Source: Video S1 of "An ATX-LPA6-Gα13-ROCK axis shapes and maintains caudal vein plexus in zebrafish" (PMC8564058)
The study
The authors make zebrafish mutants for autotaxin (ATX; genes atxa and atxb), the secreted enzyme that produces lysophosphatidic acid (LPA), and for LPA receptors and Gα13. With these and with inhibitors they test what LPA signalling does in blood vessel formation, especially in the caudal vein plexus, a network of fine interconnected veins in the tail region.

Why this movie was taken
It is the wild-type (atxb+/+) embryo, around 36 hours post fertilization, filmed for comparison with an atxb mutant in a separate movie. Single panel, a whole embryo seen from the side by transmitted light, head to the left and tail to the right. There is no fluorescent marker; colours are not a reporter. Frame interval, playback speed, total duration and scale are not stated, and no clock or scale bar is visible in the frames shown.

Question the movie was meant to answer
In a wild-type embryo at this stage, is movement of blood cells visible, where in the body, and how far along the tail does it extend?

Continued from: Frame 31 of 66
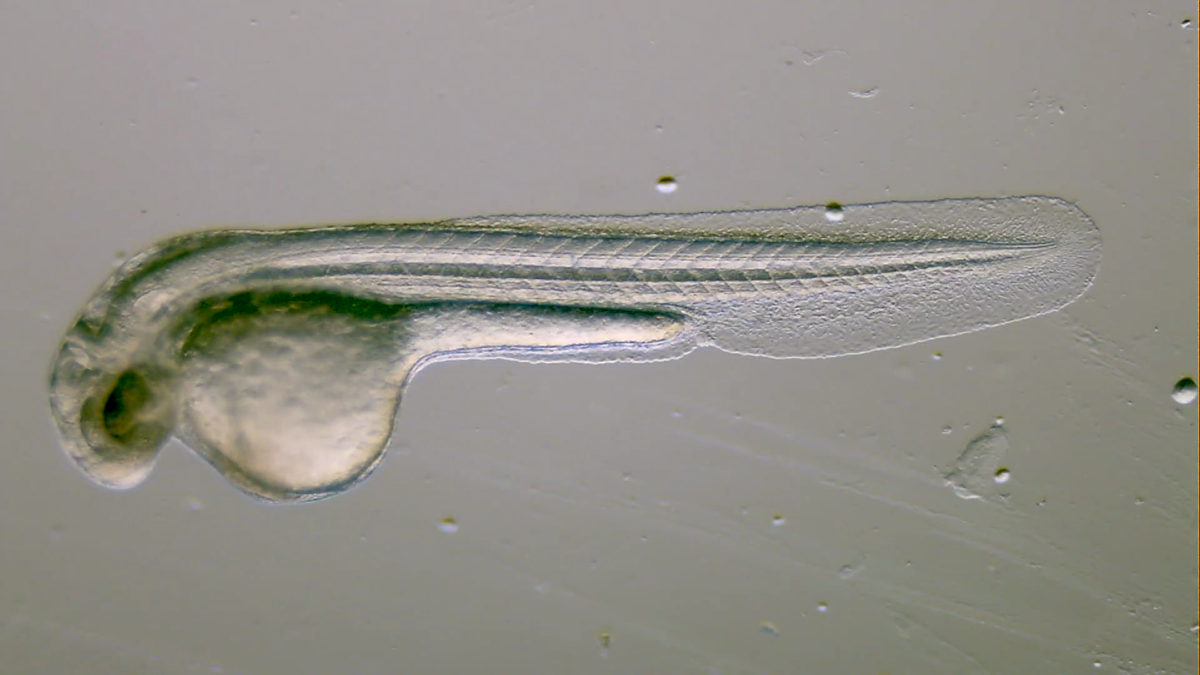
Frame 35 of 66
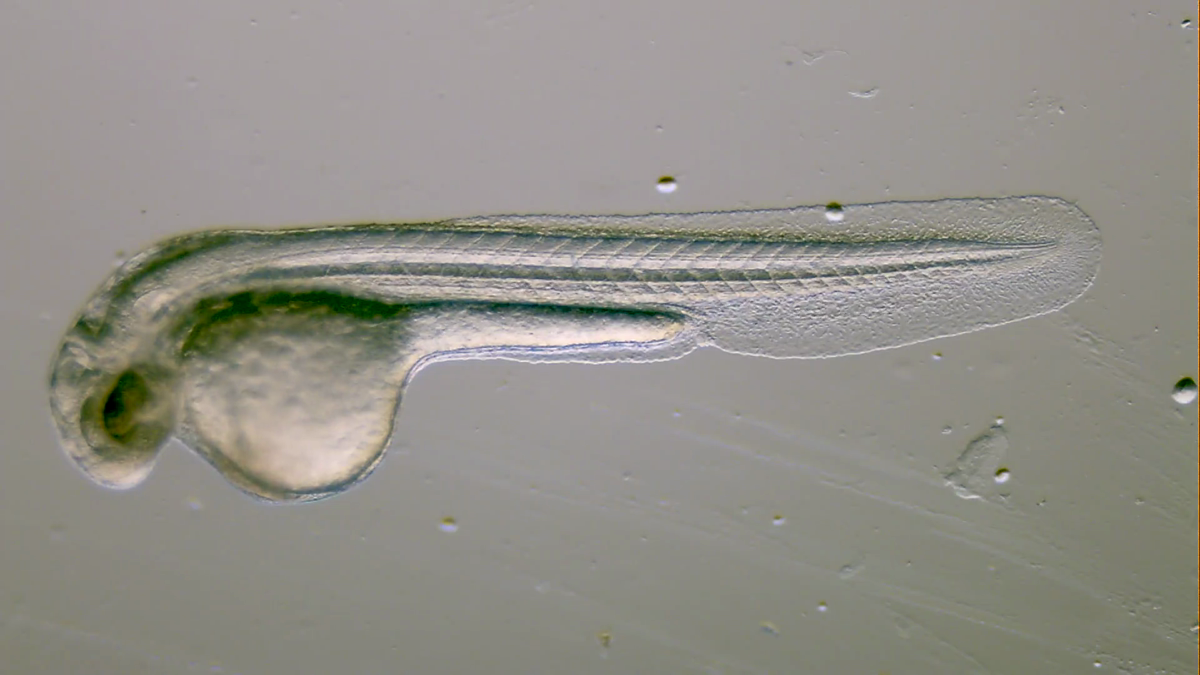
The front of the yolk, where blood re-enters the heart, moves in time with the heartbeat. The heart is active in these frames, first at its yolk-facing end and by frames 34–35 at its head-facing end, and the darker, warmer-toned rim along the front and lower yolk brightens and dims slightly with the same period. Returning red cells crowding into the heart could do this, and so could the heart tugging on the yolk surface, since no single cell can be followed along the rim. Haemoglobin may add to its tint, but light bending at the curved edge could too.

In the aorta the red cells coast down again, from about 0.4% to 0.1% of body length per frame by frames 34–35. The plexus behind the yolk extension goes on draining headward, so the tail remains perfused through the slow part of the arterial cycle.

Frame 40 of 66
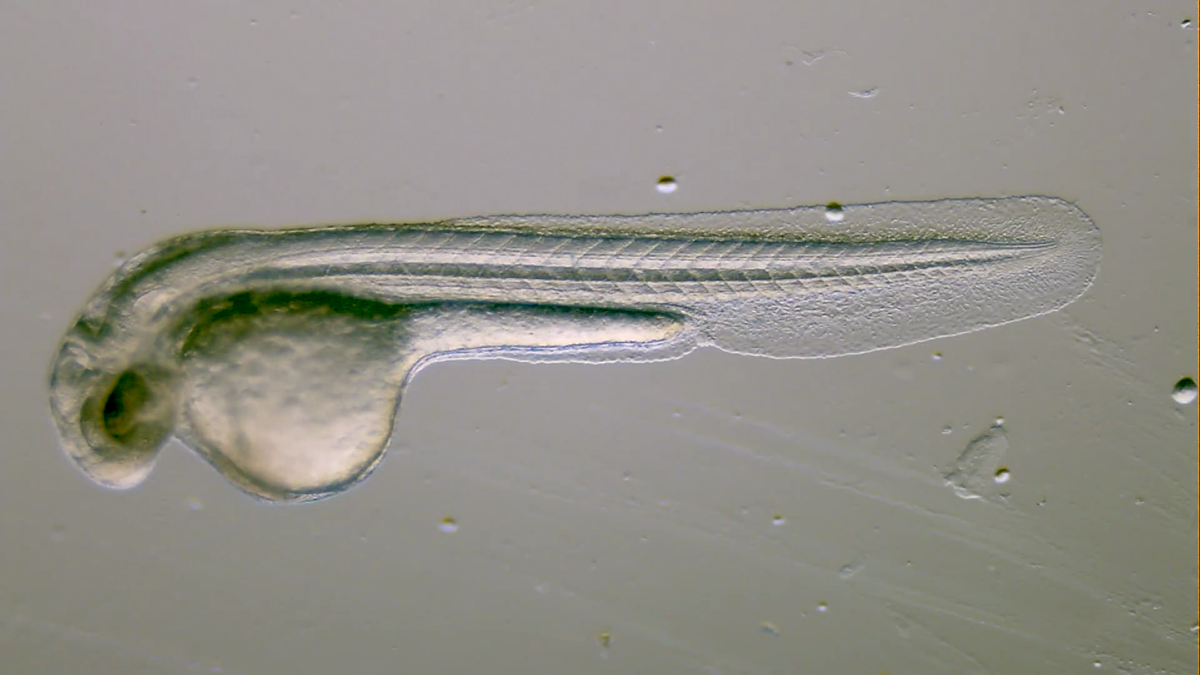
The heart ejects again and the aorta surges, but the blood stays in the main loop. From about frame 36 the aortic grain smears out once more, just after dark folding at the head-facing end of the heart, and the heart then falls quiet by frames 39–40. Below, the plexus and posterior cardinal vein continue headward without a break.

The intersegmental vessels are the telling contrast. In zebrafish they climb between the muscle blocks from the dorsal aorta at about this age, yet no moving cells show along the slanted lines here. Those lines are regular and fixed, so they are most likely the connective-tissue boundaries between muscle segments. Red cells are therefore taking the route from artery through plexus to vein and not, as far as can be seen, these side branches; such thin vessels may be unopened, carry plasma alone, or pass too few cells to detect.

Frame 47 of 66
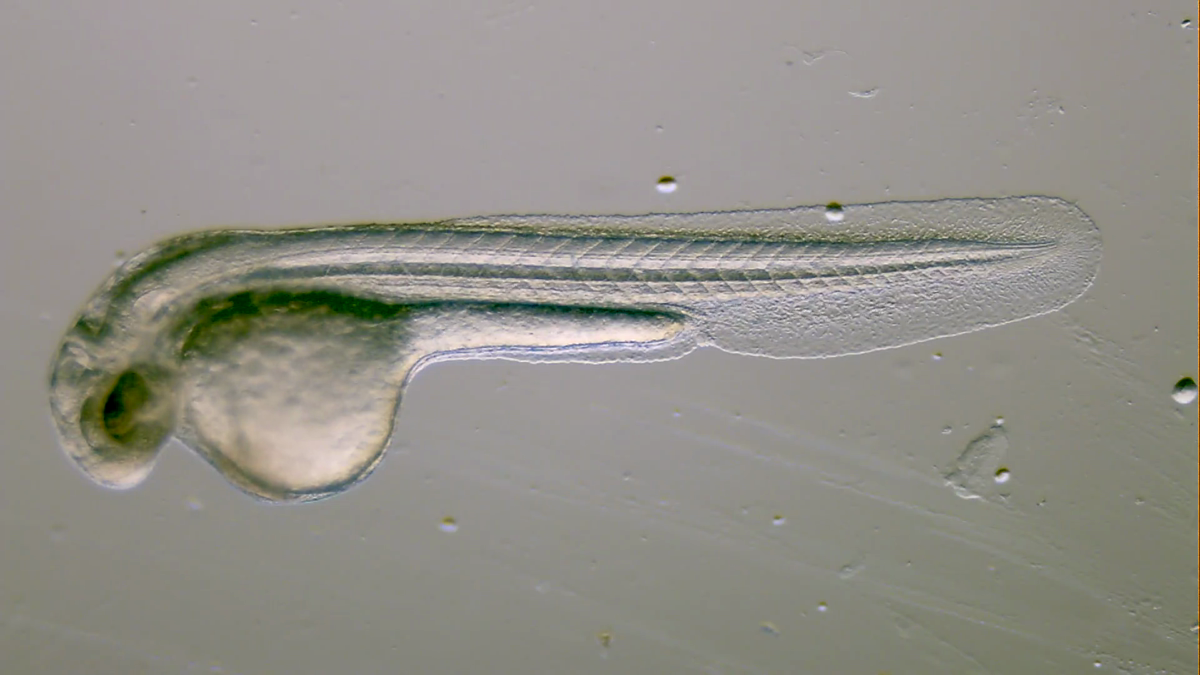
Blood turns from artery to vein deep in the tail. The caudal artery carries red cells to a point about two-thirds of the way from the end of the yolk extension to the tip of the tail fin. There the path bends sharply ventrally, and cells come back headward through the hindmost plexus channels at roughly 0.2–0.3% of body length per frame. Nothing moves in the tissue beyond the bend, so this is the present end of the circulation, with the tail tip presumably supplied by diffusion.

The heart passes through a full active phase in these frames, and the aortic cells coast down before a new surge at about frame 47. The streak on the front of the yolk keeps its place and nearly the same contrast. It could mark the common cardinal vein or a fold, but unlike the heart and aorta it shows no pulse.

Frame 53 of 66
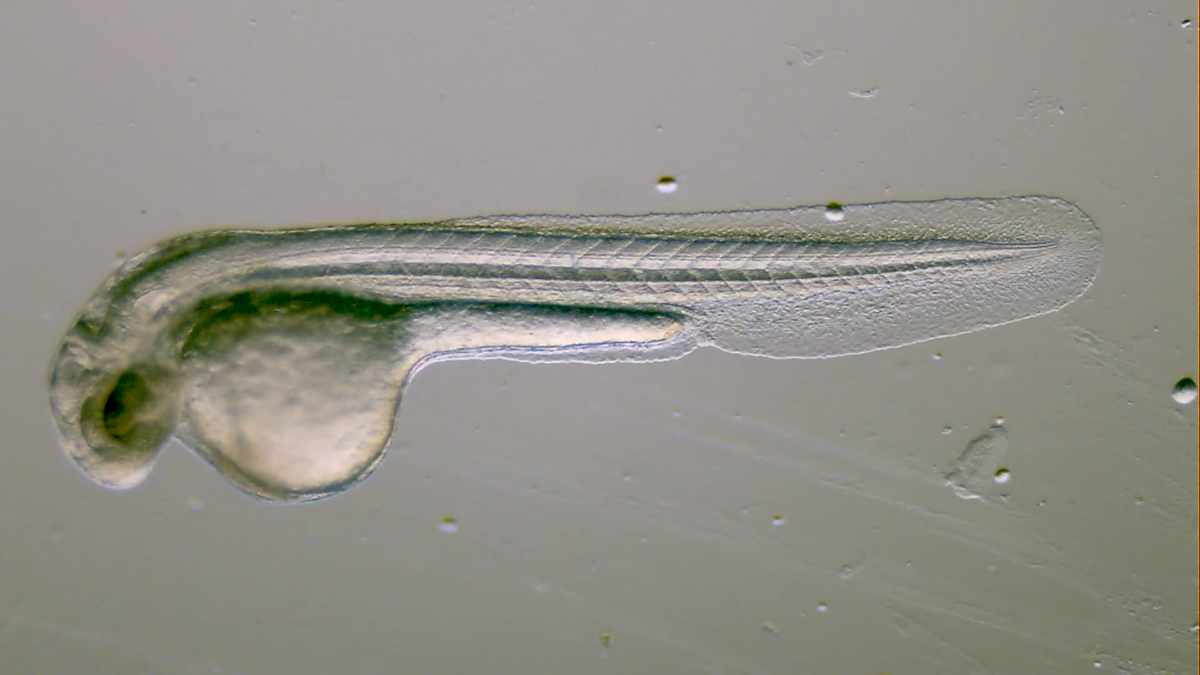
The heart keeps its rhythm, with one beat in about twelve frames. The aorta surges through frames 48–51 while the heart falls to rest, and its red cells become trackable again from about frame 52. The frame interval is unknown, but playback at 25–30 frames per second would make this about 2.1–2.6 beats per second, a plausible rate for zebrafish at this age.

Per heartbeat, trackable red cells advance about 3% of body length in the plexus and about 5% in the posterior cardinal vein. The slower passage in the plexus fits a bed where one artery's blood is divided among several channels and then gathered into a single vein. The front yolk streak hardly changes and does not follow the beat, so it cannot be used as a sign of flow.

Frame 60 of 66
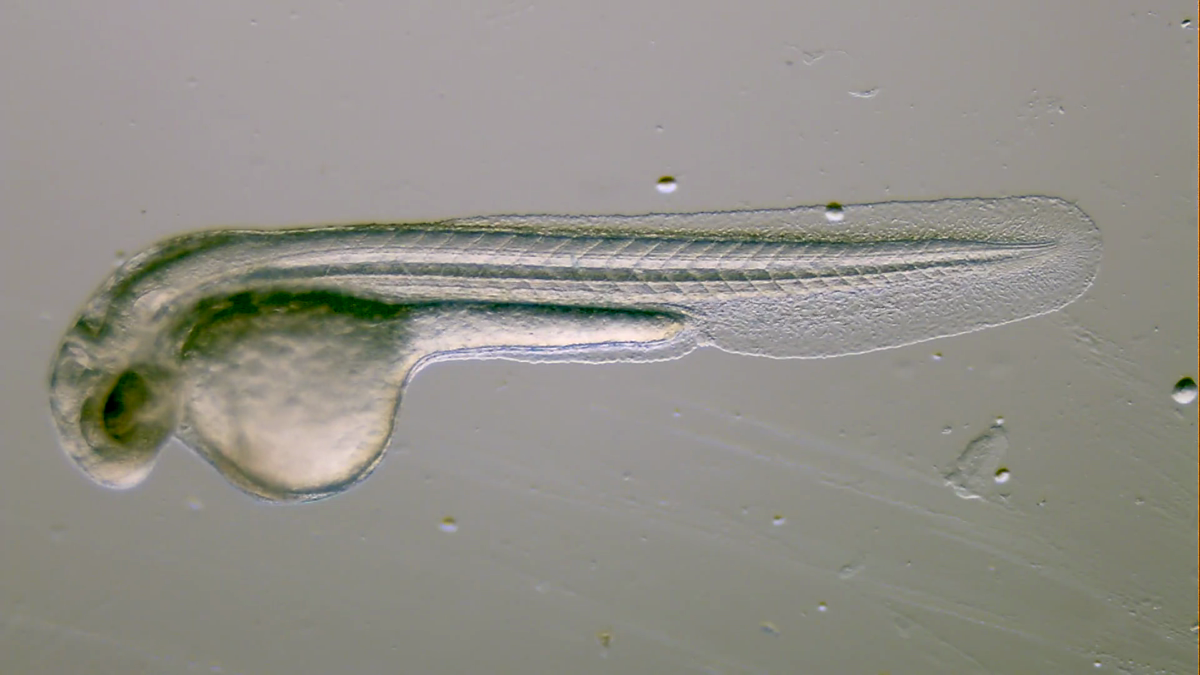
The tail's venous bed is working as a true network. Moving cells outline several channels that split and rejoin around about seven still islands of tissue, spread from just behind the yolk extension to the arterial turn. The broad central channels carry a steady headward stream, while narrow ventral loops and a thin dorsal branch pass cells slowly and irregularly; in that branch one cell creeps headward through these frames. In other zebrafish work the ventral plexus had on average 8.5 vascular loops at 36 hours, falling to 2 by 54 hours as channels merged (PMC8318303), so this count suits an embryo before that remodelling.

Uneven traffic may matter, because in that work branches that lost flow were later pruned. Nothing here reports the vessel walls, so unperfused channels would be missed. The heart and aorta complete another beat, with aortic cells slowing to about 0.1% of body length per frame around frames 55–57 before surging again.

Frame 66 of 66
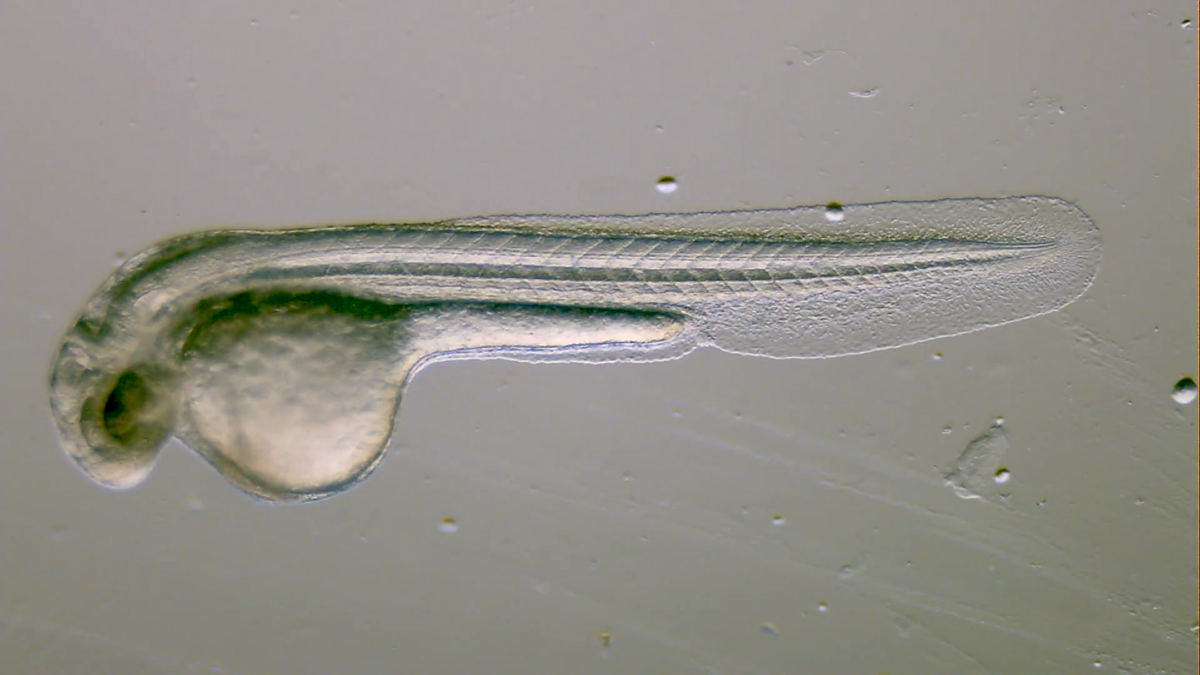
The embryo ends the movie with its circulation running as it began. The aorta passes through its last fast phase as the heart quietens by about frame 63, then starts to slow as the heart moves again. Red cells still reach the same turning point in the tail, still return headward through the same plexus channels, and still drain forward in the posterior cardinal vein. The whole movie holds between five and six heartbeats, with no stall or reversal of the main streams.

This wild type therefore sets a clear standard: pulsed arterial flow far into the tail, a plexus of several perfused channels, and smooth venous return. A mutant filmed in the same way could fairly be compared for how far blood reaches and how many channels carry it. What the movie cannot show is why the network has this form, since neither vessel walls nor LPA signalling is labelled. The front yolk streak stays fixed and without a pulse, so the last step back to the heart remains the least certain part of the loop.

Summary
The wild-type embryo has a complete, working circulation from frame 1 to 66 (real time unknown). The heart, between the head and the front of the yolk, beats once in about 11.7 frames, five to six beats in all. Movement begins at its yolk-facing end and reaches its head-facing end about three frames later. Each beat is closely followed by a surge in the dorsal aorta, starting near frames 13, 24, 36, 47 and 59. Between surges the aortic red cells coast tailward, slowing from about 0.5% to 0.1% of body length per frame.

The caudal artery turns back in the tail, and cells return headward through the caudal vein plexus (about 0.3% of body length per frame) and posterior cardinal vein (about 0.5%). The plexus flow shows no clear beat. The body stays motionless and healthy-looking, with no obvious swelling or pooled blood. Changes in yolk mottling, and the image softening and sharpening around frames 14–18 and 29–31, are not blood flow.

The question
Yes, blood-cell movement is visible. It is clear in the dorsal aorta and caudal artery (tailward), the caudal vein plexus and posterior cardinal vein (headward), and the heart beats. Flow extends about two-thirds of the way from the end of the yolk extension to the tip of the tail fin, turns there, and comes back through several plexus channels around about seven islands of still tissue. This holds in every interval. Beyond the turn nothing moves.

Not resolved are the intersegmental vessels, where no moving cells were detected; the final return over the yolk, whose front rim pulses faintly with the heart but shows no cell to follow; and flow in the head, where small spots change without a readable direction. Vessel walls are unlabelled, so unperfused channels would be missed.

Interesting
1. Arterial flow pulses strongly, while plexus flow is nearly even. Sharing each push among parallel channels could damp the pulse; confidence is moderate. Tracking gata1:dsRed cells at high speed on both sides of the turn would measure it.

2. The plexus carries blood in several channels, and its islands resemble the average of 8.5 ventral plexus loops reported at 36 hours before remodelling (PMC8318303). Another whole-embryo movie in this set, its genotype not stated in the frames, shows a beating heart and tail flow but one venous channel with no clear islands, turning back at little more than a third of the same distance. That fits a simplified plexus, but it is one embryo and weaker contrast could hide channels. Matched genotypes with kdrl:GFP would show whether channels are fused, missing or merely unperfused.

3. The trunk and yolk show no distinct melanophores, although zebrafish near 36 hours usually have them. PTU treatment, a pigment mutation or a younger stage could explain this; I am moderately sure of the absence but not of its cause. Stage matters because the plexus is still remodelling.

